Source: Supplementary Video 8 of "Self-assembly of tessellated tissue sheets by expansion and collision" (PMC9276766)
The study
The authors grow flat, single-layer epithelial tissues in silicone stencils on collagen-coated dishes, remove the stencils, and film how neighbouring tissues behave and interact over 2-3 days. They also use a computer model of tissue shape to choose starting layouts.

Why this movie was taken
It tests a starting layout of many ellipses, chosen with the model to aim at a designed target pattern. All tissues are wild-type MDCK-2 (dog kidney epithelial) cells. Yellow, cyan and magenta are display colours for separate batches of cells stained with different CellBrite membrane dyes (red, orange, green; which dye has which display colour is not stated). Colour marks the tissue of origin, not cell type. The dye is diluted as cells divide and spread, so brightness is not a biological readout. Single panel, 4× objective, montage of fields. Printed clock 0 to 80 h, 41 frames, so about 2 h apart if evenly spaced. Imaging began about 30 min after stencil removal. Scale bar 1000 µm.

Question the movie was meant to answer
How do the shapes of the tissues and the spaces or borders between them change over time, and how does the arrangement compare with the design?

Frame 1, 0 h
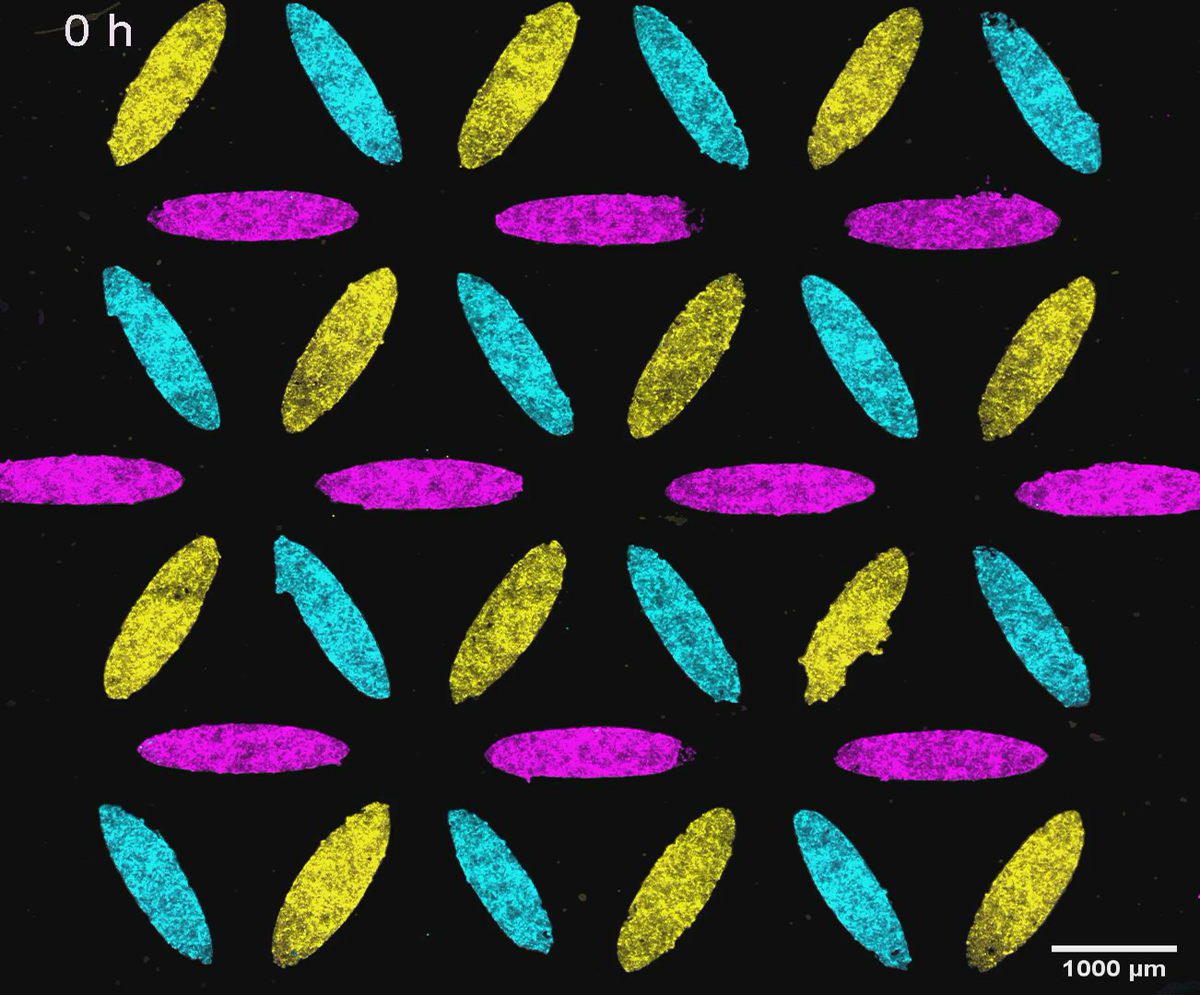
The system is an array of separate epithelial monolayers of wild-type MDCK cells, held together by cadherin junctions and gripping collagen through integrins. The three dye batches are the same cell type, so they mark tissue origin and should make no difference to adhesion. Removing the stencil gives every tissue a free edge. In other MDCK work, edge cells then extend lamellipodia and pull followers outward while division supplies more cells, and colliding homotypic fronts usually stop and form a border. The experiment asks whether starting shape and spacing alone can set where those borders form.

At 0 h no tissues have met. Each is a compact ellipse, about 1.6 mm by 0.4 mm, oriented in one of three directions according to batch. One tissue from each batch flanks every large triangular gap, and six tips face each smaller gap between the triangles. If all edges advance at similar speeds, the ellipses should probably widen into rhombi, with three meeting at triangle centres and six at tip clusters.

Most margins are still smooth, without obvious leader-cell fingers. Notches, scattered cells at some ends and one ragged tissue are probably seeding or stencil-removal defects, and will test how well the pattern tolerates imperfect starts.

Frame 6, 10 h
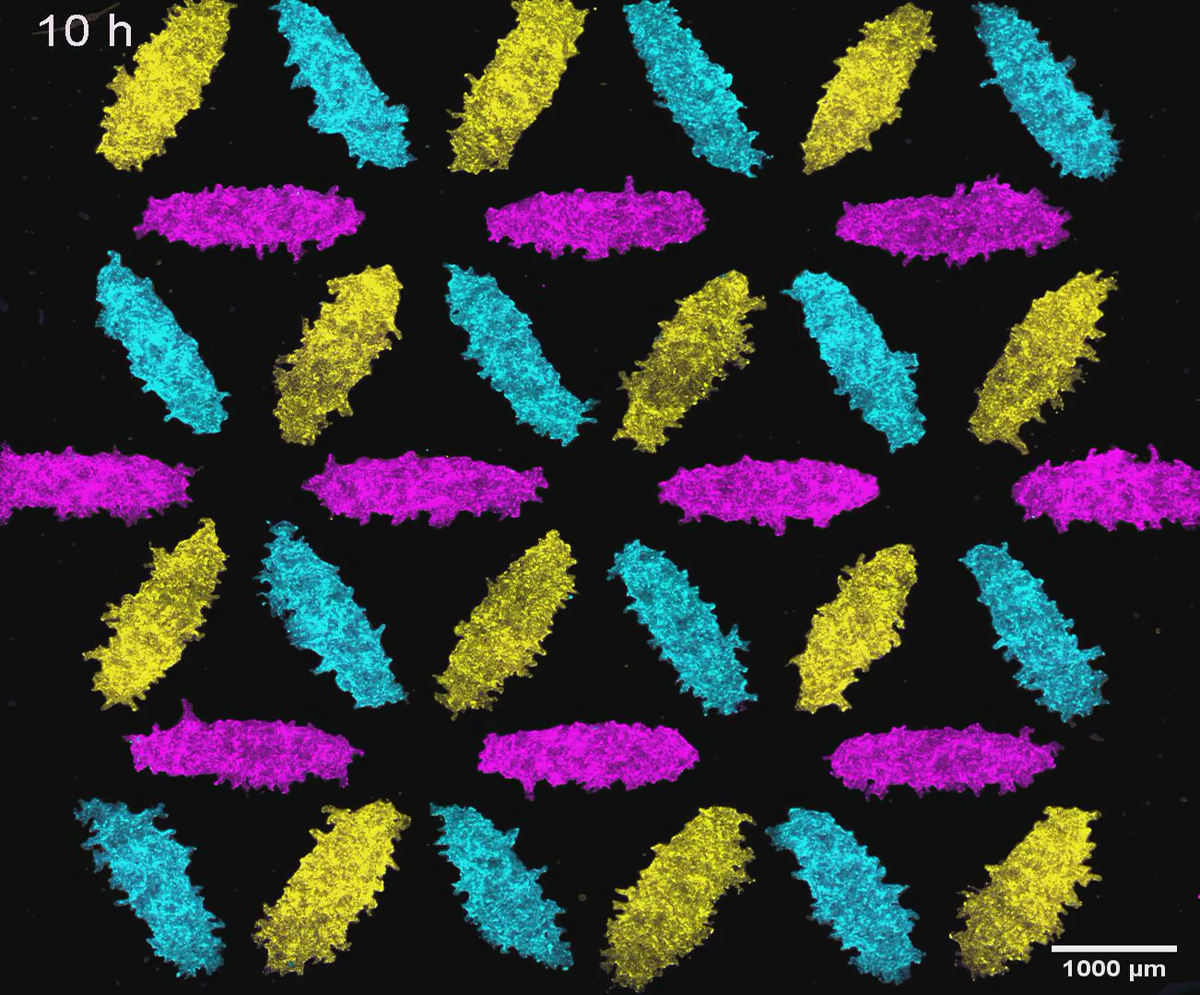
The tissues have switched from resting sheets to active outward migration, and their edges have become fingered. Small bumps line some margins by 2 h, distinct fingers appear by 4 h, and by 10 h they stud flanks and tips of all three batches, fitting the expectation that dye does not alter behaviour. In other MDCK sheets, such fingers form when leader cells with large lamellipodia pull cadherin-linked followers, while actomyosin cables restrain the edge between them. That is probably the mechanism here, though single cells are not resolved.

Net advance is still modest, roughly 50–80 µm per side, so a horizontal ellipse has widened from about 0.4 to 0.55 mm but lengthened only about 10%. Similar outward steps on every side make the ellipses proportionally plumper. Spreading and migration probably drive this more than division so early.

The ragged tissue has largely filled its notches, so some starting defects are being erased. No tissues have met, so fingers may set the first contacts.

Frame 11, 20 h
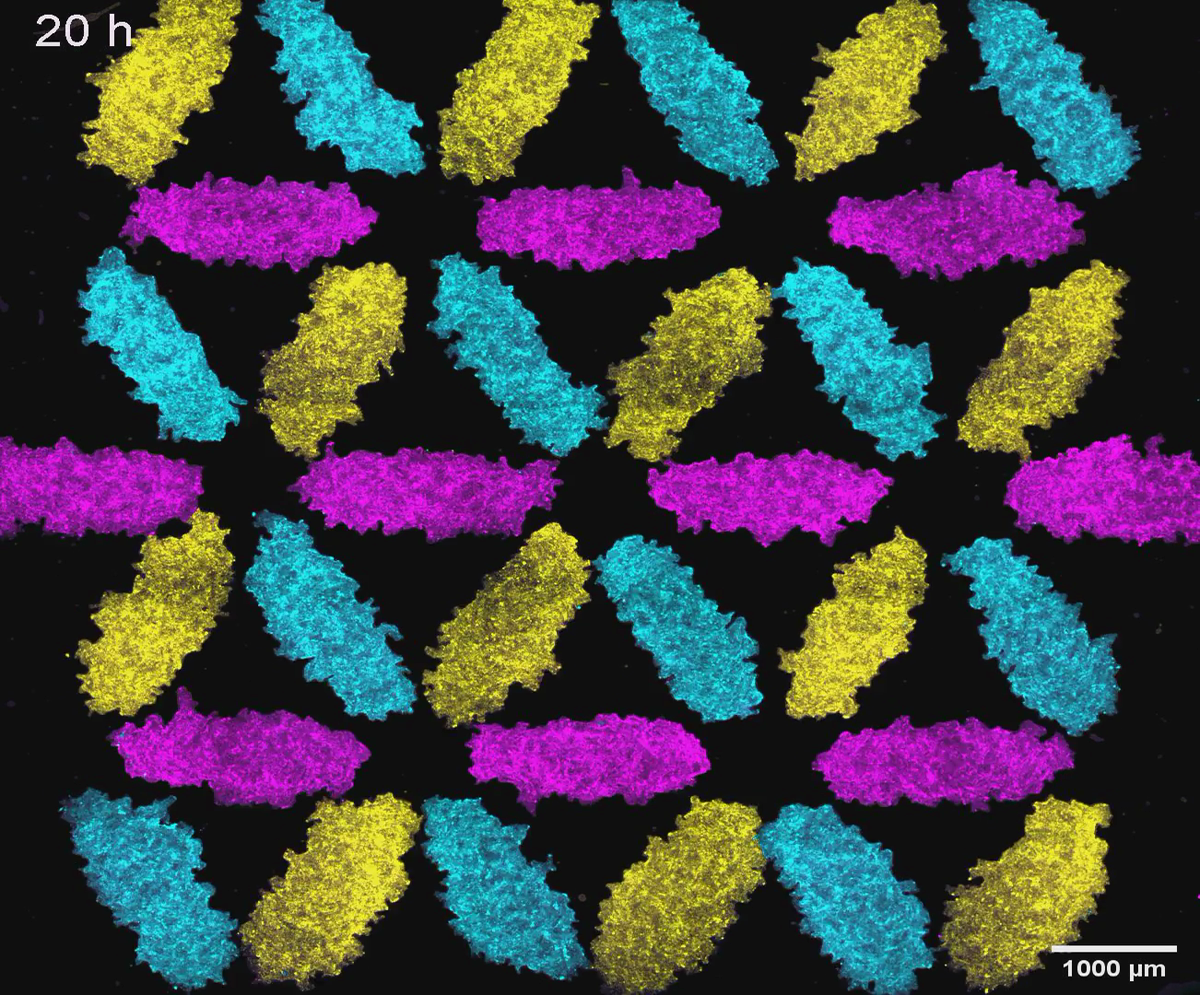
The tissues keep expanding steadily, and the first neighbours meet. A horizontal ellipse has grown from about 1.85 by 0.56 mm to 2.0 by 0.7 mm, so each edge advanced roughly 70–100 µm in 10 h, similar to or slightly faster than before. All three batches widen alike. Division probably contributes more cells by now, but single divisions are not resolved.

The fingers have stopped growing relative to the margin. Their relief peaks at about 14 h, then dips slightly to about its 10 h level as they become a little broader. The edge between them therefore now advances as fast as their tips. Leader cells have probably been joined by advancing neighbours, so fingers roughen the front without redirecting it.

The first contacts come at about 16 h, and in one a slender finger reaches across a gap to its neighbour while the margins behind are still apart, so fingers can set first contacts. By 20 h about a third of neighbouring pairs touch, mostly near tips in the six-tip clusters where starting gaps were smallest, while the large triangular gaps stay wide open. No tissue visibly crosses into another, but whether cadherin junctions have formed cannot be told at this resolution.

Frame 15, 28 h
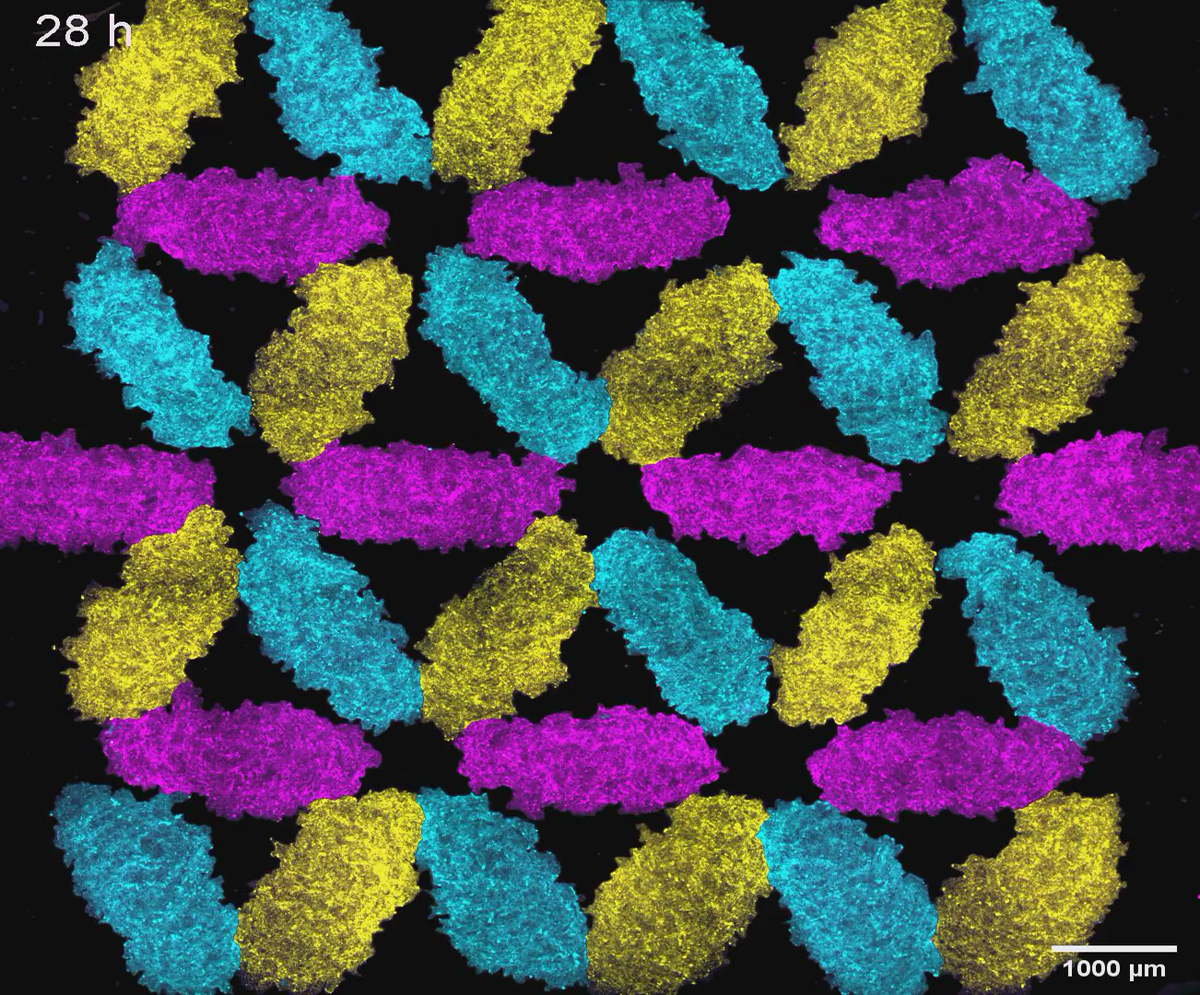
The system is changing from separate expanding sheets to a network of abutting tissues. Free margins keep advancing, about 70–80 µm per edge in 8 h, so a horizontal ellipse reaches roughly 2.1 by 0.8 mm. The contacts spread quickly through the array: about a third of neighbouring pairs touched at 20 h, but about nine in ten do by 28 h. Around the six-tip clusters, touches have become short, fairly sharp borders, typically about 0.4 mm long and mostly between neighbouring tips' sides, and these lengthen as adjoining free edges close in like a zipper.

No tissue visibly invades or overruns another. As in other homotypic MDCK collisions, touching cells have probably lost their outward lamellipodia and begun forming cadherin junctions, while migration continues wherever space remains. Dye batch makes no obvious difference.

Contacts are uneven: most pairs share a border while a few in the same cluster stay apart, and central holes persist. From about 24 h one long-lived finger meets its neighbour's flank, again letting a finger set the first contact. The triangular gaps remain open but are shrinking, and more of their corners are being sealed.

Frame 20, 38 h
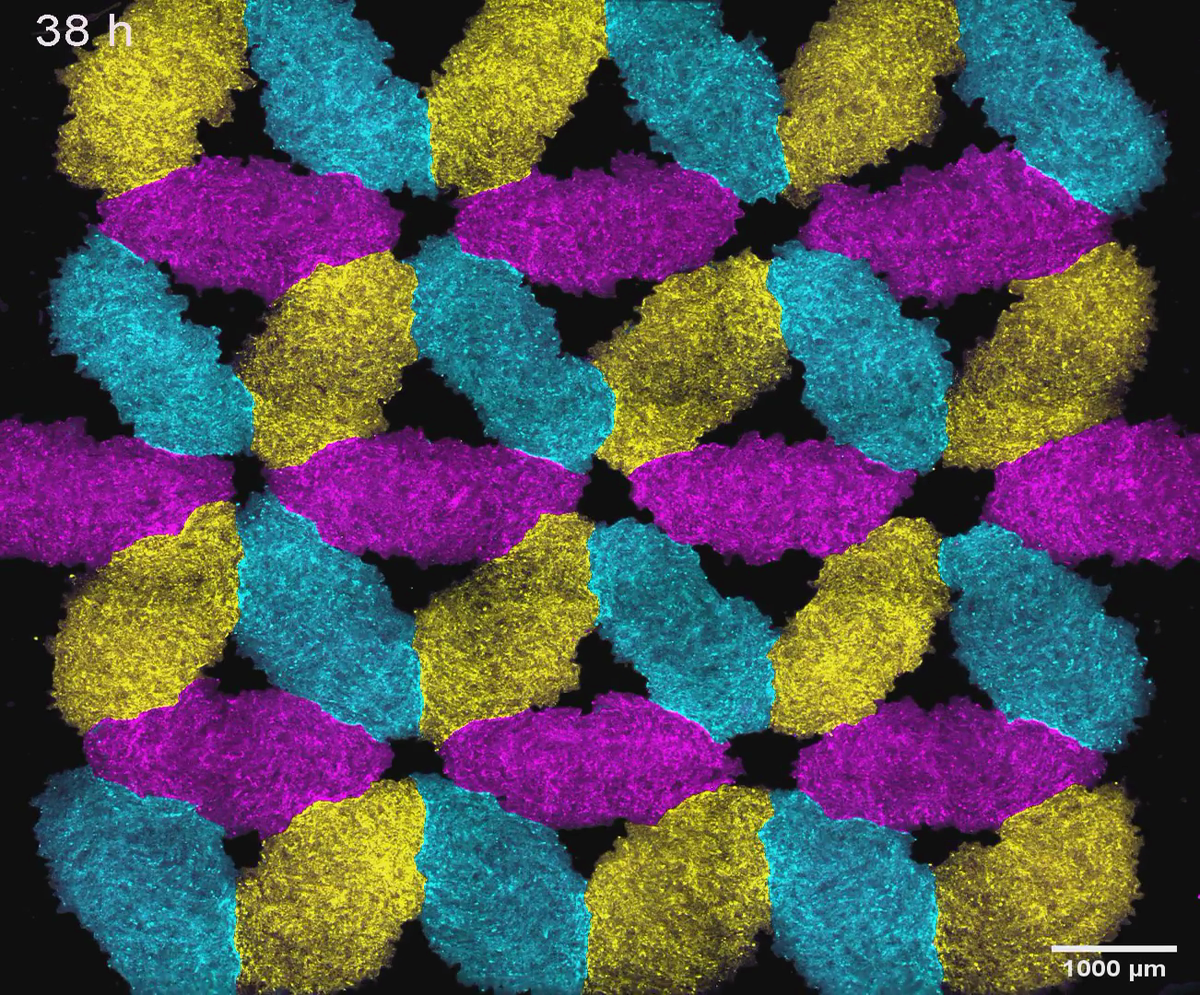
The tissues have zipped together into an almost continuous network, pinching the open space into enclosed triangles and, at most tip clusters, small separate holes. The last few neighbouring pairs met between 30 and 34 h, so the main change now is lengthening: borders grow from about 0.4 to 0.9 mm along the flanks as free edges on either side converge. Once formed, borders shift little, typically about 10 µm in 10 h and at most some 60 µm locally. They show no visible invasion, as expected when similar sheets push back about equally.

Fingers disappear where tissues meet but persist along open margins. Contact has probably suppressed lamellipodia and left a smoother, gently wavy interface, while cells facing space keep migrating. Deeper inside the tissues, motion is slowing, from roughly 9 to 3–4 µm/h, although open space remains, which fits growing crowding or contact restraint. A horizontal tissue reaches roughly 2.3 by 1.0 mm, so flanks advanced about 80–100 µm each; opposing tips closed one gap from roughly 0.65 to 0.4 mm. Blocked flanks and free tips are turning the ellipses into pointed, increasingly rhombic shapes, supporting the early prediction.

Triangles vary in size, probably because starting defects shifted when their sides met.

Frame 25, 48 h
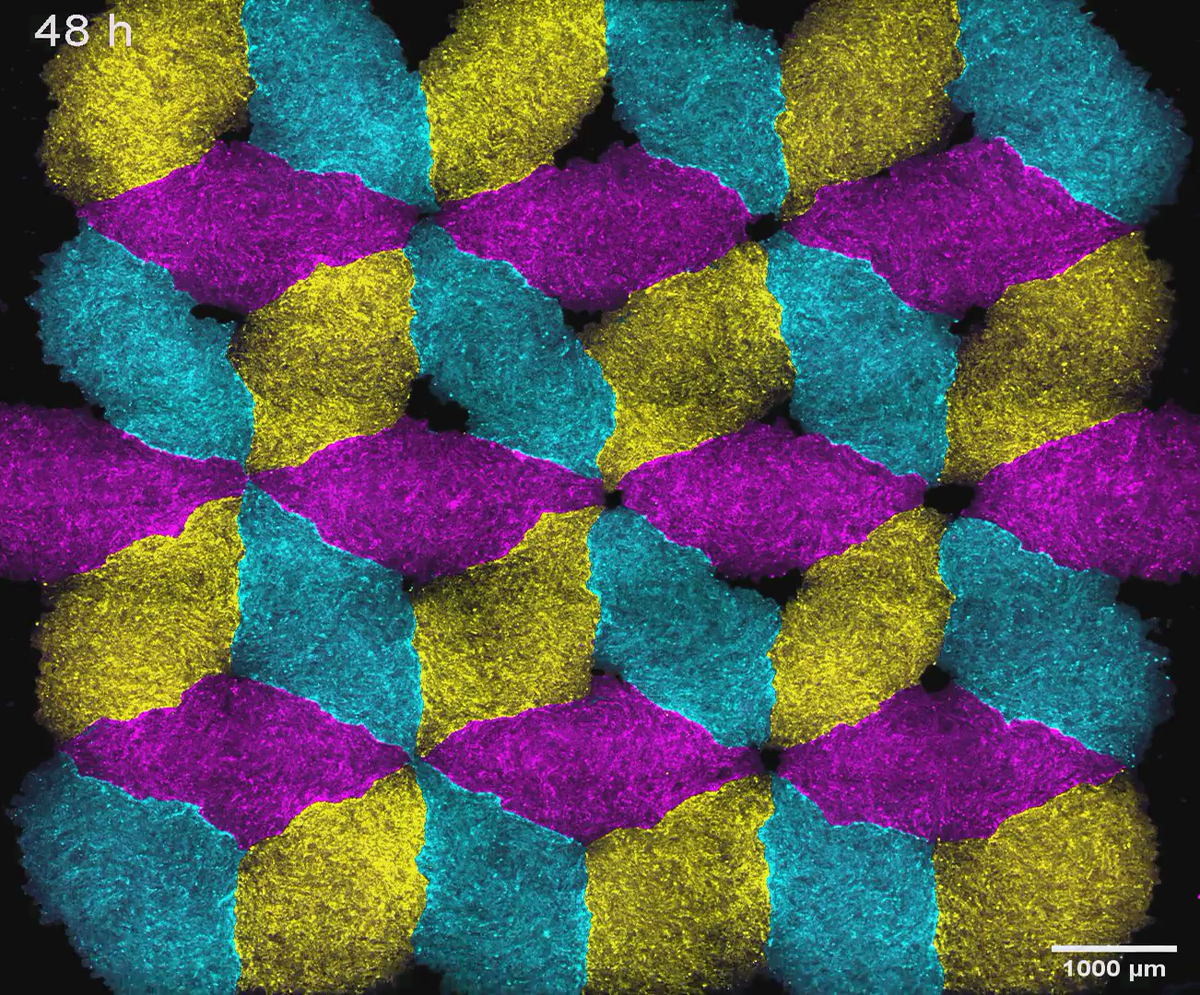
The network is now consolidating into a near-continuous sheet, as tissues close the remaining triangles and tip-cluster holes from all sides. Cells along these gaps still crawl inward on collagen. In other MDCK closures, crawling works together with a contractile actomyosin cable along concave edges (PMC4510701), but whether one acts here cannot be seen.

Closure depends on starting space: several triangles in the lower part of the array have sealed into three-way junctions and others are slits or small holes. Two tip clusters close by about 46 h, but not to a true six-way point. In each, one opposing pair of tissues meets across the hole and keeps the other tips roughly 100–200 µm apart. Opposing tips elsewhere narrow their gap from about 0.37 to 0.13 mm.

Established borders stay almost fixed, so opposing tissues appear balanced; in this study's paired collisions, mismatched width or density moves the border. Motion deep inside the tissues falls to about 1 µm/h even though gap edges still advance. Interior tissues are becoming rhombi, an arrangement resembling tumbling-block tiling. Along the array's outer perimeter, unblocked edges advance roughly 100–200 µm and stay rounded, which supports neighbour contact, rather than intrinsic tissue shape, as the source of the straight sides.

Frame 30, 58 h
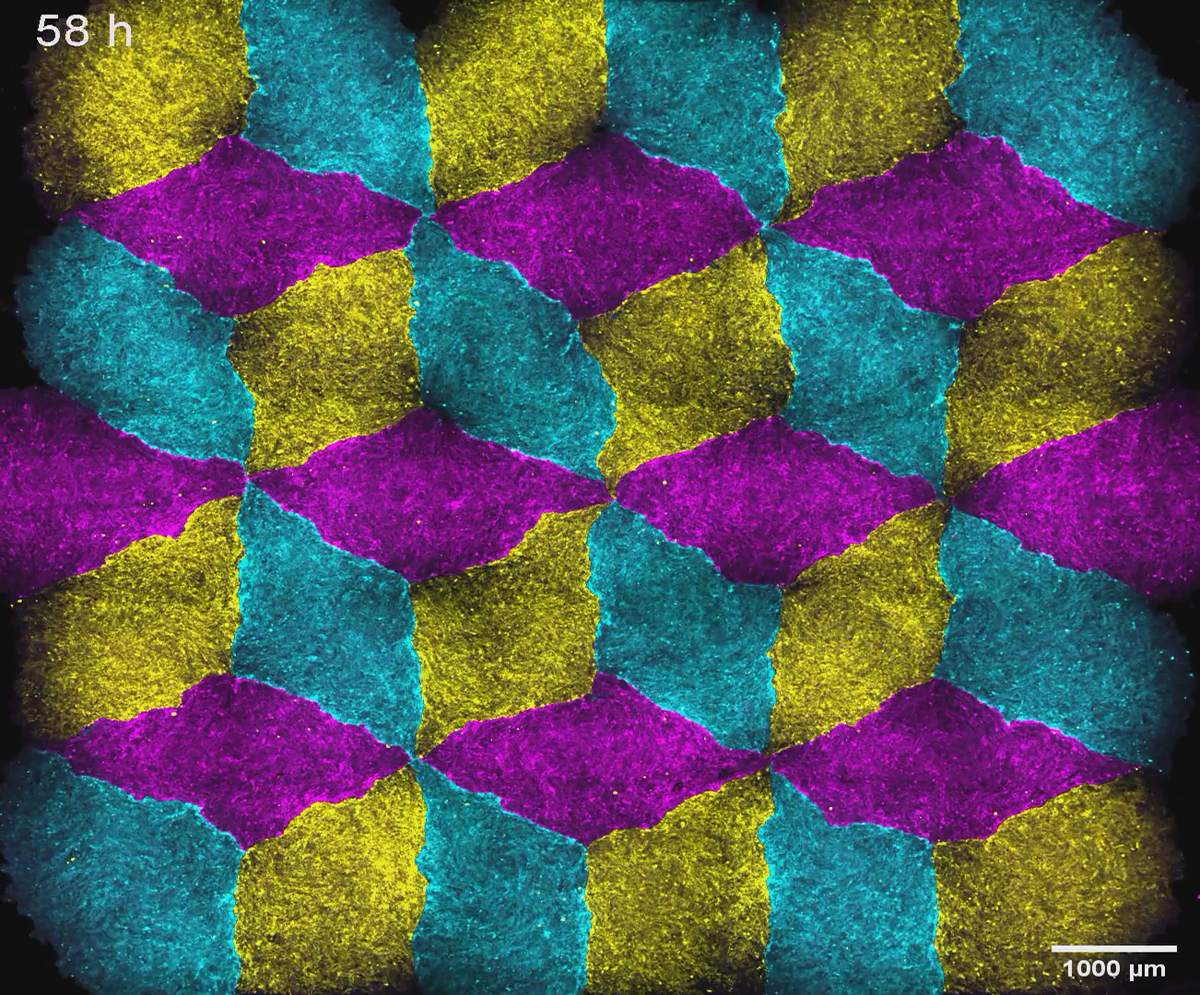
The tissues have finished closing their internal gaps, so the array is now an essentially confluent sheet still divided by tissue of origin. Cells around each gap kept advancing from all sides. Most remaining triangles sealed by about 54 h, and the largest hole and the widest tip-cluster gap closed by roughly 56–58 h, so gap size largely set the order. Former gaps stay dim, probably because the cells that filled them spread or divided and diluted their dye, rather than because holes remain.

Interior tissues are now rhombi, meeting in threes at former triangles. The tip clusters look six-way from a distance, but most have resolved as they closed: one opposing pair meets in the middle, and the other tips stop roughly 80–200 µm short. The arrangement is consistent with a tumbling-block target apart from these small bridges.

Borders hardly moved and keep small waves, probably a record of the fronts that collided there. The texture inside the tissues is also almost still, drifting only about 5 µm in 10 h, so interior cells have nearly stopped as well as the borders. Outer edges still advanced about 120–180 µm and fill notches between neighbours, so cells with free space remain motile.

